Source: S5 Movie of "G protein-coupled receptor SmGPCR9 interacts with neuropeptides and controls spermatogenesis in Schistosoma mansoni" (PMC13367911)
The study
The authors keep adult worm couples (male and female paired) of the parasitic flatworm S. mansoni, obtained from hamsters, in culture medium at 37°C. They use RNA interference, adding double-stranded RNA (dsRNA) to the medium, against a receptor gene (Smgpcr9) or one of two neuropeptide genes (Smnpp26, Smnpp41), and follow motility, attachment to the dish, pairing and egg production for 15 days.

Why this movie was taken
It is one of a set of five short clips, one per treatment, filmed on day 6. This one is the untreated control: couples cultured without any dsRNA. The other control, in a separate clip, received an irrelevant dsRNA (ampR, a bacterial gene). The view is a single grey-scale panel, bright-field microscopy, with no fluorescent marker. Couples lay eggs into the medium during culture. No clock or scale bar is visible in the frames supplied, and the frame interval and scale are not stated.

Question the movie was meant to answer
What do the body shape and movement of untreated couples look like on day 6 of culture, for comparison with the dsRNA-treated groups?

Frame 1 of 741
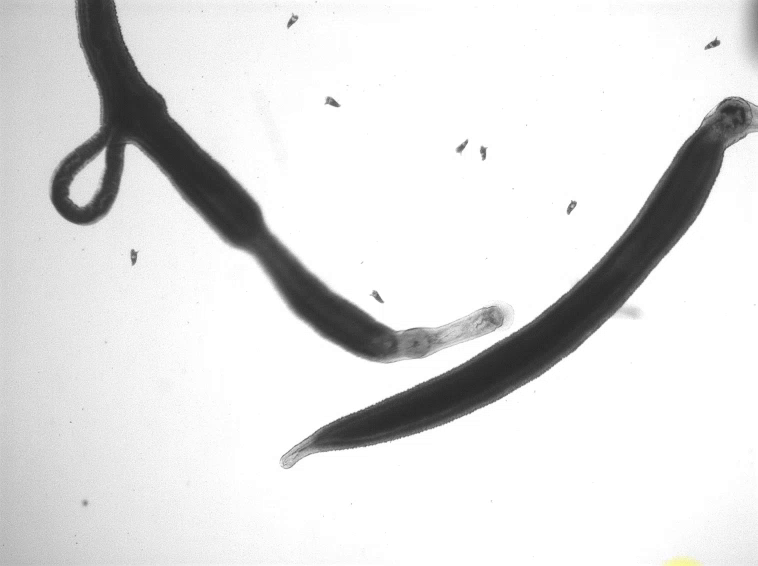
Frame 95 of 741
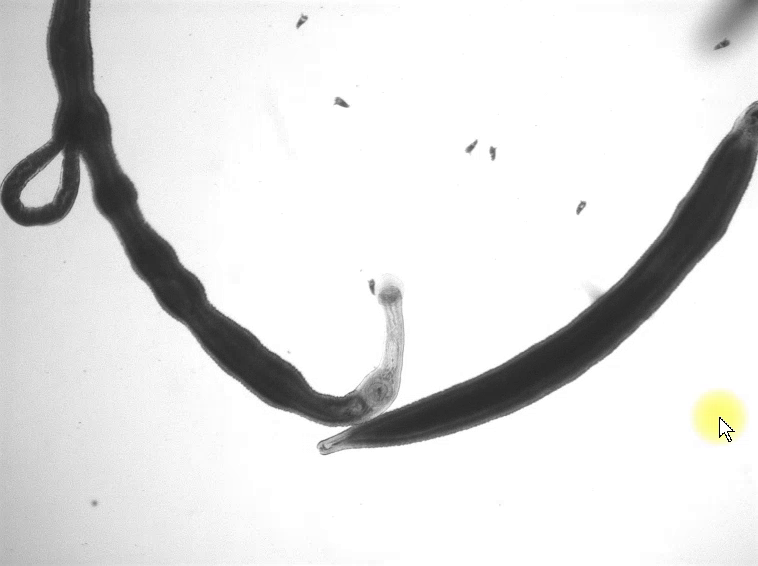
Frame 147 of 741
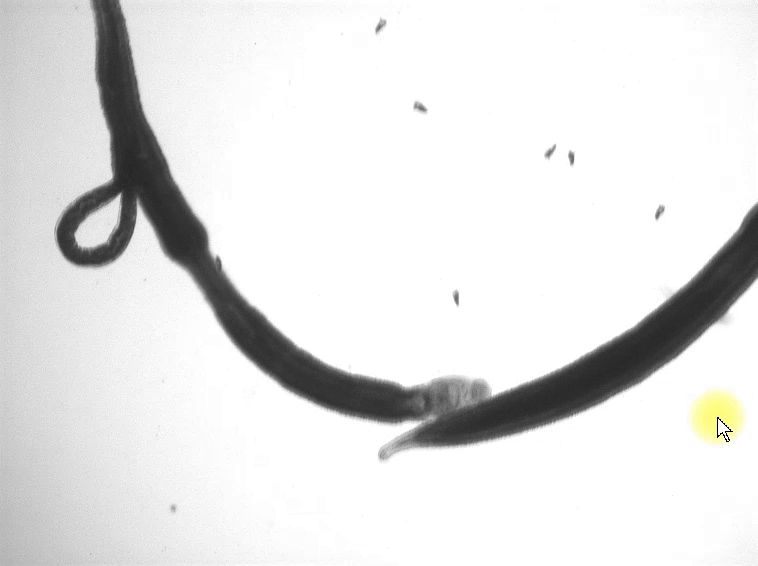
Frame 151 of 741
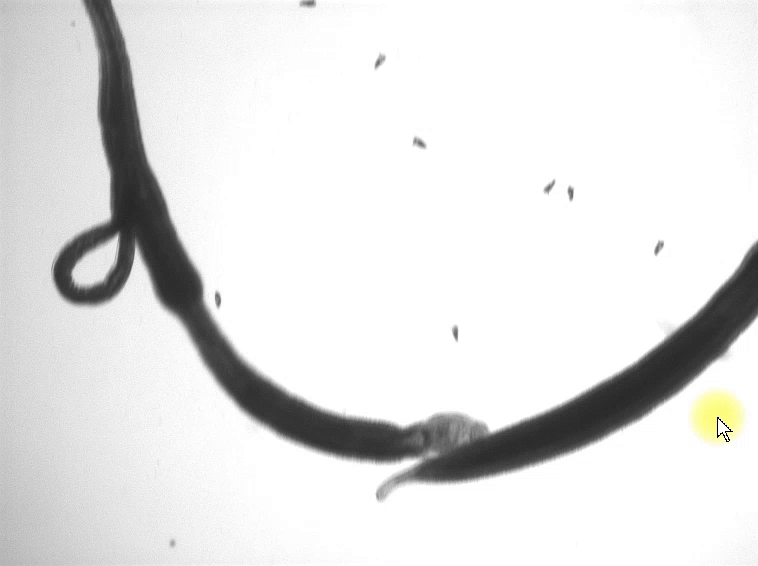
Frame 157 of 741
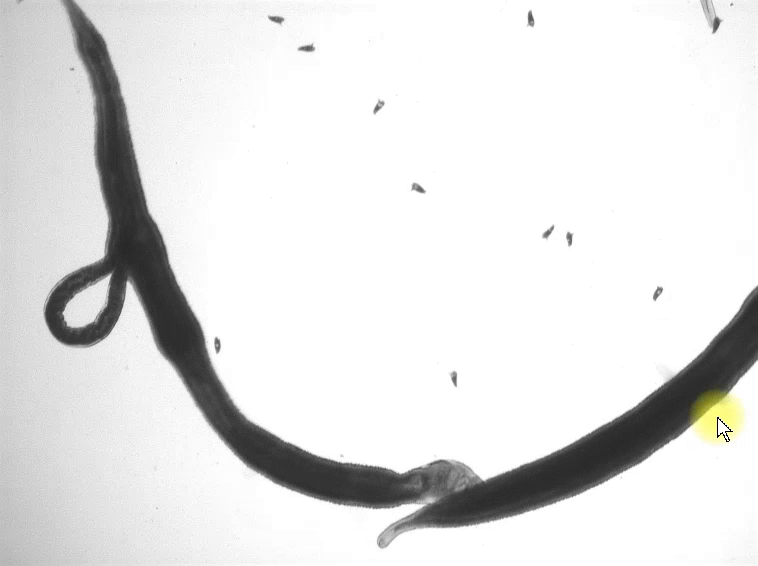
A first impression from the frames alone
Headward waves of thickening accompany net retreat, as retrograde peristalsis would predict. Seen: thick trunk segments travel toward the head in four rounds. Judged against the eggs, the male's ventral sucker and loop end up displaced backward and sideways. Known: in earthworm-type peristalsis the shortened, thick segments are anchored and the body moves opposite to the wave. Inference: if this male's thick, tubercle-bearing segments grip the dish, headward waves should carry him tailward, so the retreat could be true backward crawling and not failed forward crawling. The background describes no gait for couples. Alternatives are that the waves serve the female in the canal and the retreat is incidental, or that recoil from the oral sucker alone drives it.

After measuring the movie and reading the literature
A paired blood fluke backs up by suckers
In one paired male blood fluke, waves of thickening run towards the head while his head end shifts backward and sideways, with mouth sucker and belly sucker moving in the same interval only 2 of 47 times, and the thick body segments are not fixed in place as earthworm-type crawling would need.

Two tests this account most needs cannot be run on this clip: whether a stopped sucker grips the dish, and whether the unseen hind body does the pulling. What follows comes from one male.

The waves and the retreat are real. After stage motion was removed by following the eggs, a width map along his trunk shows thin and thick bands travelling headward in four of four rounds. A pale internal mark stays put along the body while a thin band passes over it. Over the same frames the ventral sucker ends about 112 pixels tailward, but also 186 pixels sideways.

The proposed mechanism is not supported. Earthworm-type crawling needs thick segments to stay fixed. Thick stretches were still in none of 78 frames, and slid sideways nearly as fast as thin ones. In the mechanism's favour, thick parts moved more slowly than thin parts in 63% of frames, and thin parts lagged tailward. The lag is expected of any headward wave with stretched thin parts, gripping or not. Backward steps were at best weakly tied to wave position. My texture tracking is imperfect (r about 0.5 against hand marks), so a minor push from the waves remains possible.

The head region gives a better account. The oral sucker stops for many frames while the neck stretches and the ventral sucker moves mostly back; then the oral sucker leaves and the neck shortens while the ventral sucker stays. Both moved in 2 of 47 intervals, against 8.1 expected, and in 1 of 48 by image matching, against 6.6. Of 19 ventral-sucker moves 14 were tailward, 2 headward and 3 mainly sideways. At a finer threshold the overlap is 6 against 11.7. This looks like stepping backward on two anchors; the anchoring is inferred.

None of the four other clips shows a worm walking backward. One, the ampR control, shows bulges with the head end in place, so waves can occur without retreat.

In the passages read, the source paper says only 'normal movement'; Fig 5 gives stills and S11 Fig a motility score. The nearest paper opened, PMC4055629, counts ventral-sucker attachment and tail speed and gives no gait in the passages read. A mechanics paper I recall could not be found. Two-sucker stepping is a familiar kind of movement, so this is at most a new case. Filming whole worms at a known rate, with contact imaged from below, would settle it: the account fails if a stopped sucker is not in contact, or if retreat continues with both suckers free.

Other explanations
1. Retrograde peristalsis with thick segments as anchors (the reader's claim; about 15%).
FOR: right overall direction. In 78 frames with both kinds, thick points moved more slowly along the axis than thin ones (4.3 vs 7.1 px per 6 frames; slower in 63% of frames, p=0.003), and thin points lagged tailward by a median 4.9 px (p=0.0004). Thick stretches were slower when the ventral sucker was still (2.5 px) than when it stepped (4.9 px).
AGAINST: the tailward lag is expected of any headward wave with stretched thin parts, so it does not test grip. Thick segments were never still (0 of 78 frames below 1 px per 6 frames; median total 8.2 px). They slid sideways by a median 4.8 px per 6 frames, against 6.2 for thin, a measure that does not use texture. Pooled over all points, width hardly relates to axial motion (rho 0.03). In ventral-sucker steps thin parts did not lead tailward (thin +1.0, thick -2.5 px). Backward steps did not track anterior width or its change (p 0.38, 0.92), and were only weakly tied to the thin band being mid-trunk (p 0.047, uncorrected). Texture tracking agreed only moderately with the hand-marked loop base (r 0.48, median difference 7 px per 10 frames), so a minor contribution from the waves is not excluded.

2. Passive oral-sucker recoil alone (about 5%).
FOR: the neck shortens abruptly when the oral sucker leaves.
AGAINST: the ventral sucker stays still during recoil; the retreat comes before it.

3. Waves serve the female in the canal or internal pumping and are unrelated to travel. This concerns the waves only and is compatible with the best explanation. The ampR male shows bulges with his head in place. Not separable here.

4. Pull or push by the off-frame posterior body or by the touching neighbour (about 20%).
FOR: the posterior is mostly unseen, the sideways sweep is large, and the neighbour touches the head in some frames.
AGAINST: it does not by itself predict that the two suckers avoid moving together. Stage motion is removed by the eggs.

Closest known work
Nearest opened: PMC4055629 (passages opened). Movies of adult S. mansoni; measures posterior-tip speed, coiling and how many males stay attached to the plate by the ventral sucker. Same: the ventral sucker as the grip on plastic. Left as new: alternation with the oral sucker, backward steps, and simultaneous headward trunk waves, in one worm.
PMC7117656 (passages opened): worms in mouse veins attach by the ventral sucker or wedge in the vessel; pairs migrate against flow. No gait in the passages.
PMC3542114 (passages opened): PKA activity in suckers and muscle; 'peristaltic' used only for the uterus.
PMC13642640 (passages opened): review; no gait found.
PMC3894222 (title and abstract opening only, not opened): a serotonin receptor controls S. mansoni movement.
PMC6851163 (not opened, abstract): fish crawling forward and backward with two suckers.
PMC3784775 (not opened, abstract): leech crawling, sucker detachment, elongation and contraction.
From memory only: a 2019 J R Soc Interface study on the mechanics of schistosome locomotion probably treats suckers and body waves. Two searches did not return it; unchecked, it lowers the novelty estimate.

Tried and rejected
Pooled width-versus-speed correlation on texture flow: near zero, with a tracker only moderately validated (r 0.40-0.55). The thin-minus-thick difference was significant (p 0.0004, neighbouring frames not independent) but is not evidence of grip, because continuity of a travelling wave gives the same sign. Coupling of steps to wave phase: at best weak. Direction of oral-sucker moves was measured towards the ventral sucker, so 'backward' there largely means neck shortening and is not used as evidence; net displacement relative to eggs is. Widths at the bottom frame edge, about frames 165-187, are invalid because the trunk leaves the view. Time and scale are unknown, so no physical speeds. Not done: blind marking, a contact test, tail tracking, a second walking worm.

